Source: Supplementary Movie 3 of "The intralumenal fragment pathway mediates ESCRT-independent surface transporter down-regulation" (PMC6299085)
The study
The authors use budding yeast (Saccharomyces cerevisiae) to ask how nutrient transporters of the cell surface are removed and degraded. They tag transporters with GFP, expose cells to different triggers (toxic sugar analogue, heat stress, cycloheximide) and follow the GFP in living cells.

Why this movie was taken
It is the cycloheximide case in a wild-type cell; a companion movie uses a vps36∆ mutant. The live cell expresses Hxt3-GFP, a tagged surface hexose transporter, and was treated with 100 µM cycloheximide (45 min in the figure legend, 90 min in the methods). FM4-64 stains vacuole membranes. Three panels of the same cell, in the listed order: Hxt3-GFP (left) and FM4-64 (middle), both inverted so darker means more signal, and the merge (right; GFP green, FM4-64 red, overlap yellow). HILO fluorescence microscopy, one cross-section about 1 µm into the sample, at 30 °C. Time-lapses were acquired for 5 min; the interval and exact span of this clip are not stated, and no clock or scale bar is visible in the frames supplied.

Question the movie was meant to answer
Where is Hxt3-GFP relative to the vacuole membranes after cycloheximide, and does the arrangement of either signal change over time?

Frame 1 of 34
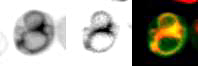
This budding yeast cell is disposing of a hexose transporter, Hxt3-GFP, that normally sits in the plasma membrane and imports glucose. Cycloheximide blocks protein synthesis and, for other yeast transporters, promotes ubiquitin-dependent uptake through TORC1 hyperactivation (PMC8508209). In the classical route, ESCRT complexes then sort ubiquitinated cargo into vesicles inside the endosome, which are released into the acidic, protease-filled vacuole when the two fuse. Other transporters are instead placed on the vacuole's limiting membrane even when ESCRTs work, and earlier work counts Hxt3 among them; there, fusing vacuoles can cut the membrane where they touch into the lumen (PMC9584418). The movie can test where Hxt3 lies and whether it moves.

Much of the Hxt3-GFP has probably already left the surface: the cell edge is only faintly marked, while the transporter outlines two adjoining vacuoles, overlapping FM4-64. Both markers are densest where the vacuoles meet, with Hxt3 strongest toward one end of that contact, and a second shared patch flanks the larger vacuole. These patches could be vacuole membrane or clustered endosomes pressed against it. Weaker GFP in both lumens suggests some cargo has already been delivered, since GFP resists vacuolar proteases, though out-of-focus membrane may contribute. One frame cannot show fusion.

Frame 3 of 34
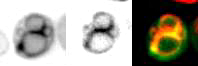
The vacuoles stay docked and separate while Hxt3 rearranges along their contact. The broad Hxt3 accumulation at one end gives way to a narrower band along more of the interface, matching the FM4-64 band there. At that end the band forks around a small, paler compartment, so the earlier wedge was probably membrane crowded where three compartments meet, perhaps two large vacuoles and a small vacuole or endosome. In vacuole docking studied elsewhere, membrane inside such a boundary can be cut out and internalised at fusion, so cargo there is positioned for degradation, but neither vacuole has taken in a fragment yet.

Beside the larger vacuole, the Hxt3 patch becomes denser and more compact over successive frames, without a matching gain in FM4-64. This suggests cargo gathering, or endosomes clustering, rather than simply more membrane, though a small focus shift could contribute. Both lumens keep weak, even GFP, giving no sign of a burst of delivery.

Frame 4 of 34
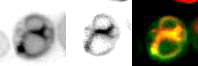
Hxt3 is again concentrated where the two large vacuoles meet the small, paler compartment: the narrow band has thickened back into a wedge at that three-way junction, with FM4-64 still lining the contact and forking there. The earlier shift from wedge to band was therefore reversible, not a step toward fusion. The docked membranes are probably flexing, or tilting through the imaging plane, while mobile cargo redistributes within them. The fuller overlap of the two markers comes partly from better alignment of the channels, since the whole FM4-64 outline had been offset from the Hxt3 outline in the previous frame.

The Hxt3 patch beside the larger vacuole is now a compact, rounded spot, while FM4-64 there stays modest. That persistent mismatch favours a cargo-rich membrane domain or a cluster of endosomes against the vacuole over simple membrane pile-up. The boundary remains intact and both lumens stay evenly weak, so there is no visible sign of fusion or of new delivery into them.

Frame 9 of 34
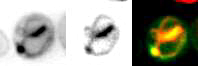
The small compartment has probably fused with the larger vacuole. The Hxt3-rich membrane separating them, the lower arm of the fork, fades and then disappears along with its weaker FM4-64 arm, and the larger vacuole's lumen now extends into that space. A shift of the compartment out of the imaging plane remains possible. With the three-way junction gone, the wedge resolves into one oblique, dense rod carrying both markers, probably the remaining contact between the two large vacuoles, straightened as they settle against each other.

The rod still appears to reach the vacuole outline at one end and taper toward the notch between the vacuoles at the other, so a freed internal fragment is not evident. Both lumens remain weakly labelled, with no clear burst of delivery.

Beside the larger vacuole, FM4-64 has now condensed with the Hxt3 spot while thinning along the adjoining flank. This weakens my earlier mismatch argument: stacked vacuole membrane is again as plausible as clustered endosomes.

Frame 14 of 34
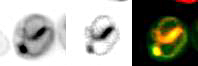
The two large vacuoles remain docked, and their contact now curves around the smaller one, which has become rounder and bulges toward its larger neighbour. Membrane flexing or a slight tilt could produce this. Hxt3 briefly breaks into two dense lobes along the contact, then merges again into an oblique rod, with a fainter tail following the curve to the opposite vacuole edge. FM4-64 traces the same arc, so the rod is most likely a cargo-rich stretch of a continuous boundary, not a freed fragment; my earlier view that the contact was straightening did not hold.

Hxt3 probably redistributes within this boundary while remaining concentrated there. The boundary persists and neither lumen brightens, so fusion and delivery of this membrane are not evident.

The flanking Hxt3 spot stays dense and shifts slightly inward, and FM4-64 stays with it at much the same level. This steadiness leaves clustered endosomes and a cargo-rich patch of vacuole membrane both possible.

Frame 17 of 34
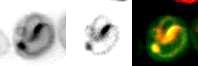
The docked vacuoles are reshaping their shared boundary, and its two ends now behave differently. At one end, Hxt3 and FM4-64 remain packed in a short rod that swings steeper and hooks into the larger vacuole's outer membrane, so this stretch is still attached. Toward the opposite end, the sharp Hxt3 tail spreads and fades, and FM4-64 becomes diffuse there. The larger vacuole now wraps further around its narrower neighbour, so this part of the boundary is probably tilting relative to the optical section. Fusion starting at that edge would look similar, but residual signal from both markers and the absence of a clear lumenal opening argue against calling it.

Beside the smaller vacuole, Hxt3 faintly outlines a small pale compartment overlying diffuse FM4-64, probably another small vacuole or an endosome entering the plane.

The flanking Hxt3 spot moves outward along the vacuole and looks smaller by the end, while FM4-64 stays with it. With no distinct rise in lumenal GFP, this is more likely movement or focus than delivery.

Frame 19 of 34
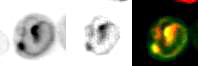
The two large vacuoles have probably begun to fuse at one edge of their contact. The boundary membrane carrying Hxt3 and FM4-64 lets go of the side where its tail was fading, swings away and shortens into a hooked flap. Its free tip now points into the lumen, and pale lumen runs around the tip from one former vacuole to the other, enclosed by a shared outline. My earlier preference for tilting over fusion at that edge now looks less likely, though one optical section cannot exclude a connection above or below.

The flap's other end still joins the outer membrane through a thinner band, so no free fragment has been released. In vacuole fusion studied elsewhere, membranes merge around the edge of the contact and the enclosed boundary is cut into the lumen for degradation. Hxt3 is concentrated in the membrane positioned for that fate.

The flanking Hxt3 spot persists, apparently uninvolved, and lumenal GFP does not clearly rise.

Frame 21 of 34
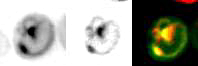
The boundary membrane between the two large vacuoles is gathering into a compact mass, which fits a flap recoiling after one edge opened. Over these frames its free end first swings toward the larger vacuole's side, then shortens. Hxt3 becomes a dense wedge and FM4-64 a tight crescent, with little of the faint tail left. Pale lumen now passes broadly below it, supporting the probable opening. Both markers condense together, so membrane and cargo are probably being drawn together.

The mass is not free. A thinner FM4-64-rich arm still ties it to the notch in the outer membrane, and by the last frame a weaker Hxt3 point reaches the opposite flank, closing off a small pale lobe. That lobe may be the unfused remainder of the smaller vacuole or a separate compartment in view, so complete fusion cannot be claimed.

The flanking Hxt3 spot lengthens along the vacuole edge and FM4-64 follows, favouring spread along membrane over release inward. Lumenal GFP shows no clear rise.

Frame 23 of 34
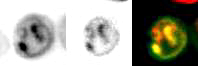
The boundary membrane unfolds again, and its last clear anchor to the vacuole outline becomes hard to see, so it may be coming free inside a fused vacuole. The compact Hxt3 mass first sends an arm deep into the larger vacuole's lumen while FM4-64 still ties its base to the notch. The notch then smooths into one rounded outline, leaving an elongated Hxt3 rod, with weaker FM4-64 along it, surrounded mostly by lumen. Loss of the notch is what completed fusion should produce, as the two outer membranes become one. The condensation I described earlier was therefore transient, perhaps a sheet folding or turning.

Release is not proven: FM4-64 haze persists between the rod's base and the outline, and both outlines blur, so a focal shift could hide a tether. Hxt3 is less dense in the rod, but the surrounding lumen gives no convincing sign of dispersal or breakdown. The flanking Hxt3 spot rounds up again and stays at the vacuole edge, apart from this event.

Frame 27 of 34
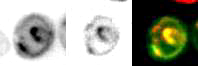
The former boundary membrane curls within what looks like one large vacuole, but its old attachment shows again first. The Hxt3 rod sends an arm back toward the place where the notch had been, and FM4-64 reaches the vacuole outline there, so the smoothed outline did not mean that the membrane had come free. The rod then shortens into two linked lobes and settles as a dense, C-shaped body with FM4-64 following the same curve. Such changes fit a flexible sheet or cup turning in the lumen.

FM4-64 haze between this body and the flank opposite its base thins, leaving clearer lumen there, but that is not the side where a tether is expected. On the side of the base, both markers build up a weak haze from the hollow of the C to the vacuole wall. It could be a remaining attachment, part of a cup seen obliquely, or the surface of another vacuole lying just outside the plane. Hxt3 regains density, so its earlier weakening was not breakdown, and lumenal GFP away from the haze does not clearly rise.

The flanking Hxt3 deposit stretches along the vacuole edge, with FM4-64 weaker and mainly on its inner side. That revives clustered endosomes as a possibility, although channel misalignment could contribute.

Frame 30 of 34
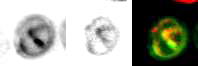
The Hxt3-rich membrane opens from a curled body into a V that encloses a pale pocket against the vacuole wall. The C first stretches into two lobes joined by a thin neck; then, mainly in the last step, one weaker arm sweeps toward the wall while the denser lobe lengthens toward it at the other side. FM4-64 follows both arms and the haze in the hollow clears into the pocket, so that haze was probably this sheet, or the pocket's own surface, viewed obliquely. The pocket could be an internalised cup, or an unfused vacuole still bounded by the contact membrane.

Hxt3 now peaks in the lower lobe, whereas FM4-64 stays strongest at the bend. Cargo has probably redistributed within the membrane, though channel offset could exaggerate this.

The flanking Hxt3 deposit thins along the vacuole edge and loses about half of its denser signal in this section, FM4-64 staying weak beside it. Spreading alone would not remove that much, so part of it has probably left the plane. Lumenal GFP does not clearly rise, giving no sign that it was delivered.

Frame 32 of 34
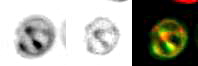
The internal membrane still bounds a pale pocket against the vacuole wall, and that pocket now looks more like a separate compartment than open lumen. It rounds up and, by the last frame, holds less GFP than the lumen across the membrane, with a faint Hxt3 line closing its far side. Unmixed contents would favour a small unfused or newly docked vacuole, though blur from nearby membrane could exaggerate the difference. FM4-64 briefly traces the lower arm almost to the outer wall, suggesting attachment there. Complete fusion and release of this membrane, which I had leaned toward when the notch vanished, are therefore doubtful.

Hxt3 draws into two dense lobes joined by a thin neck, while FM4-64 remains strongest at the bend and weaker in the Hxt3-rich lower lobe. Cargo is probably concentrating in parts of a continuous sheet, or the sheet is folding there.

The flanking Hxt3 deposit dims further and then recovers only part of its signal as a compact spot. Lumenal GFP does not clearly rise, so loss from the plane explains this better than delivery.

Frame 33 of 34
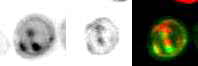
The pale pocket and the membrane arm that closed it are gone within one frame, and the lumen now carries even, weak Hxt3-GFP up to the vacuole wall. This is what fusion of that last small vacuole should look like: contents mix and the contact membrane between the two is freed to collapse. The pocket could instead have rotated out of the plane, so fusion here is probable rather than shown.

The internal membrane has also lost its V shape. Hxt3 now forms a faint small spot and a dense round body near the vacuole wall, with little GFP linking them in this section. FM4-64 shows two matching concentrations, both displaced the same way from Hxt3 by nearly a body's width, although much of the vacuole outline and the flanking deposit align. If the channels were taken in sequence, the internal membrane probably moved between exposures, as loose or weakly tethered material would. However, FM4-64 haze still joins the upper part to the outer membrane, so release remains unproven.

A small Hxt3 spot appears on the opposite vacuole edge, perhaps a retracted membrane remnant or an endosome entering the plane. The flanking deposit persists.

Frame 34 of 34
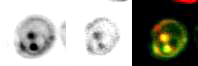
The internal membrane has drawn into two compact bodies, probably fragments of the old contact now inside the vacuole lumen. The upper Hxt3 spot becomes much denser and rounder, the FM4-64 haze that tied it to the outer membrane clears, and lumen surrounds it in this section. The lower body lies so close to the vacuole wall that a gap is barely resolved. FM4-64 now nearly coincides with both, so the earlier displacement was probably motion between exposures. The bodies may be separate fragments or two folds of one sheet joined out of plane.

A paler patch lies between them and the opposite wall, where the Hxt3 spot has spread into a thicker stretch of membrane. Its GFP matches the rest of the lumen and no FM4-64 line closes it off, so it looks like open lumen rather than the old pocket returning. That supports my suggestion that the pocket fused and mixed its contents.

Across the movie, Hxt3 stayed with FM4-64-marked membrane as vacuole boundaries were reshaped and probably internalised through fusion. The flanking deposit persisted but weakened late, and lumenal GFP never clearly rose, so breakdown itself was not seen.

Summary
Surface transporters such as Hxt3 are internalised and degraded in the vacuole. ESCRT can sort them into endosomal vesicles; alternatively, membrane at a docking contact can be cut into the lumen when vacuoles fuse, a route earlier work assigns to Hxt3 in wild-type cells (PMC9584418). In frame 1 of this cycloheximide-treated cell, much Hxt3-GFP was already inside, lining two docked vacuoles and concentrated at their contact. Times can only be given as frames: about 9 s each if the clip spans the full 5 min, which is not stated.

A small adjoining compartment probably fused by frame 9. The main contact kept flexing until frames 17–19, when one edge probably opened and its membrane swung into the lumen. It condensed by frame 21, and the notch between the vacuoles blurred at frame 23, but an arm to the same place showed again afterwards. The membrane then curled and opened into a V around a pale, GFP-poor pocket (30–32). At frame 33 the pocket vanished and the lumen became even, probably a last fusion, leaving two compact bodies apparently in the lumen (34). Complete release remains unproven in one optical section. A separate Hxt3 deposit beside the vacuole persisted but weakened late, and lumenal GFP never clearly rose.

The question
The movie answers this partly. Location is fairly clear: Hxt3-GFP lies on the vacuole outline, is strongly enriched with FM4-64 at the contact (frames 1 and 9), and gives weaker signal in the lumen and at the cell edge. Both signals change. They leave one side of the contact together (17–19), condense (21), re-form as a V around the pocket (30–32) and finish as two largely shared internal bodies (34). This supports cargo-bearing boundary membrane being internalised during fusion, probably in more than one step. Release is uncertain because tethers could lie out of plane and the lower body almost touches the wall. Degradation was not seen. A wild-type cell alone cannot show whether ESCRT is needed. In the vps36∆ companion movie, two vacuoles also round into one with FM4-64 membrane left inside, so that reshaping does not need Vps36.

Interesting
1. The flanking Hxt3 deposit compacted and spread repeatedly, then fell to less than half its signal by frame 31 with only partial recovery. It could be clustered endosomes awaiting fusion or a cargo-rich vacuole domain. Similar deposits carrying both markers sit beside vacuoles in the paper's wild-type sugar-analogue and heat-stress movies, so they are not peculiar to cycloheximide. Co-imaging an endosome marker (Vps8 or Snf7) and a vacuole membrane protein (Vph1) would identify it.

2. FM4-64 in the Hxt3-rich internal membrane fell from about four times the vacuole outline (frames 9–16) to about one to two times (29–34), while Hxt3 stayed dense, and the two peaked in different parts (30). Membrane may unfold or be lost while cargo concentrates in subdomains. Confidence is low, since display clipping, channel offset or movement could contribute. Simultaneous two-camera imaging, with photobleaching to measure Hxt3 mobility, would test it.

3. The internal membrane became two round bodies (33–34), perhaps separate fragments or folds of one sheet. The change in shape is clear; fragmentation is moderately to weakly supported. Fast z-stacks would show any connection or tether. Longer imaging in wild type, and in cells lacking the protease Pep4 or the lipase Atg15, would show whether the bodies are broken down.

